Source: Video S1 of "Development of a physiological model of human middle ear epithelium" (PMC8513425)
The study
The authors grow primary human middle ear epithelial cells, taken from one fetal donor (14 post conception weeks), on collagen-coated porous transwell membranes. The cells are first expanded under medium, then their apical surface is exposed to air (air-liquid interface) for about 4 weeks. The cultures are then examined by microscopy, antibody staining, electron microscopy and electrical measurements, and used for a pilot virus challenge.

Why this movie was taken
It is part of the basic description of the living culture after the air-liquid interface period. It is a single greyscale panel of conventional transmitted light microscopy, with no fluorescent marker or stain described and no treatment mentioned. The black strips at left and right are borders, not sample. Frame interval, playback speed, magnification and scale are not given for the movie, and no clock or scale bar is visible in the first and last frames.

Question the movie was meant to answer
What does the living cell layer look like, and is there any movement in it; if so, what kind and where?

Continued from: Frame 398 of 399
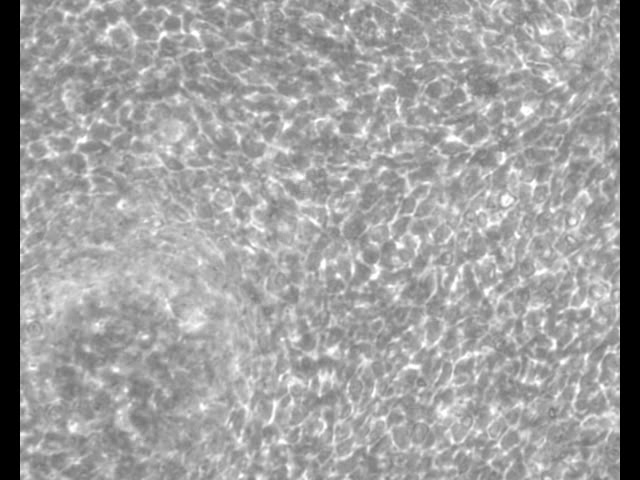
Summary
Middle ear epithelium is a barrier that, in the body, also clears itself: joined cells seal the surface, secretory cells supply mucus, and ciliated cells sweep it toward the Eustachian tube. This culture shows both a stable sheet and local beating. From frame 1 to 398, tightly packed polygonal cells kept their borders and neighbours, with no division, extrusion or sliding. A rounded mound, bordered by curved streaks that are probably elongated cells, neither swelled nor collapsed.

On this fixed sheet, more than a dozen patches, each one to a few cells wide, moved back and forth rhythmically through the whole movie. They lay in the flat sheet and also inside the mound, and those with a strong narrow rhythm covered about 3% of the field. Their apparent cycles lasted about four to seven frames and differed between sites. The strongest cluster, in the flat sheet above and beside the mound, can be followed at 128–136, and a small body over another patch was rocked in place at 372–390. Most of the remaining cells showed no rhythm.

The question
The movie answers this well. The living layer is a continuous, cobblestone-like sheet with one fixed mound (frames 1, 121, 212, 300 and 398). Movement is present: rapid, repeated, local beating in scattered patches of anchored cells, in the flat sheet and on the mound, from the first frames to the last. Motile cilia are by far the likeliest cause, because the motion is cell-sized, rhythmic and stationary, and because distant sites keep different rates while quiet cells between them do not change. Compression affects the sheet in common steps and does not explain this. Individual cilia are not resolved. No cell migration and no transport of material across the surface can be seen.

The absolute beat rate is unknown, since the recording speed is not given and a new picture comes only every second frame. If the movie plays in real time at 25 to 30 frames per second, the apparent rates are about 3 to 7 per second, and the true ones could be higher. Reported rates for the middle ear and Eustachian tube are 8 to 15 per second (PMC4055728).

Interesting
First, the mound and its curved rim suggest that cells pile up, fold, or lie over pumped fluid, with neighbours stretched around it. I am confident that it is fixed and that patches on it beat, but unsure which structure it is. Confocal sections with actin and p63 staining would separate these, and blocking ion transport should shrink a fluid dome over hours.

Second, distant patches beat independently, while some close neighbours move in step, as the strongest cluster and the patch beside it do. Fluid or mucus linking neighbouring cells could cause this. I am confident of the shared rhythm, less so of the reason. Uncompressed high-speed imaging would give true rates and stroke directions, acetylated tubulin staining of the same cells would confirm cilia, and warming should raise the rate.

Third, beating is not seen to carry anything along. Small ring-like bodies stay put, even one that is rocked by a beating patch. They may be attached shed cells, vacuoles or trapped secretions. Sparse or poorly aligned tufts might fail to drive a current, or nothing free may be present to reveal it. Tracer beads on the apical surface would test transport, and gentle washing with mucin, membrane and viability dyes would identify the bodies.

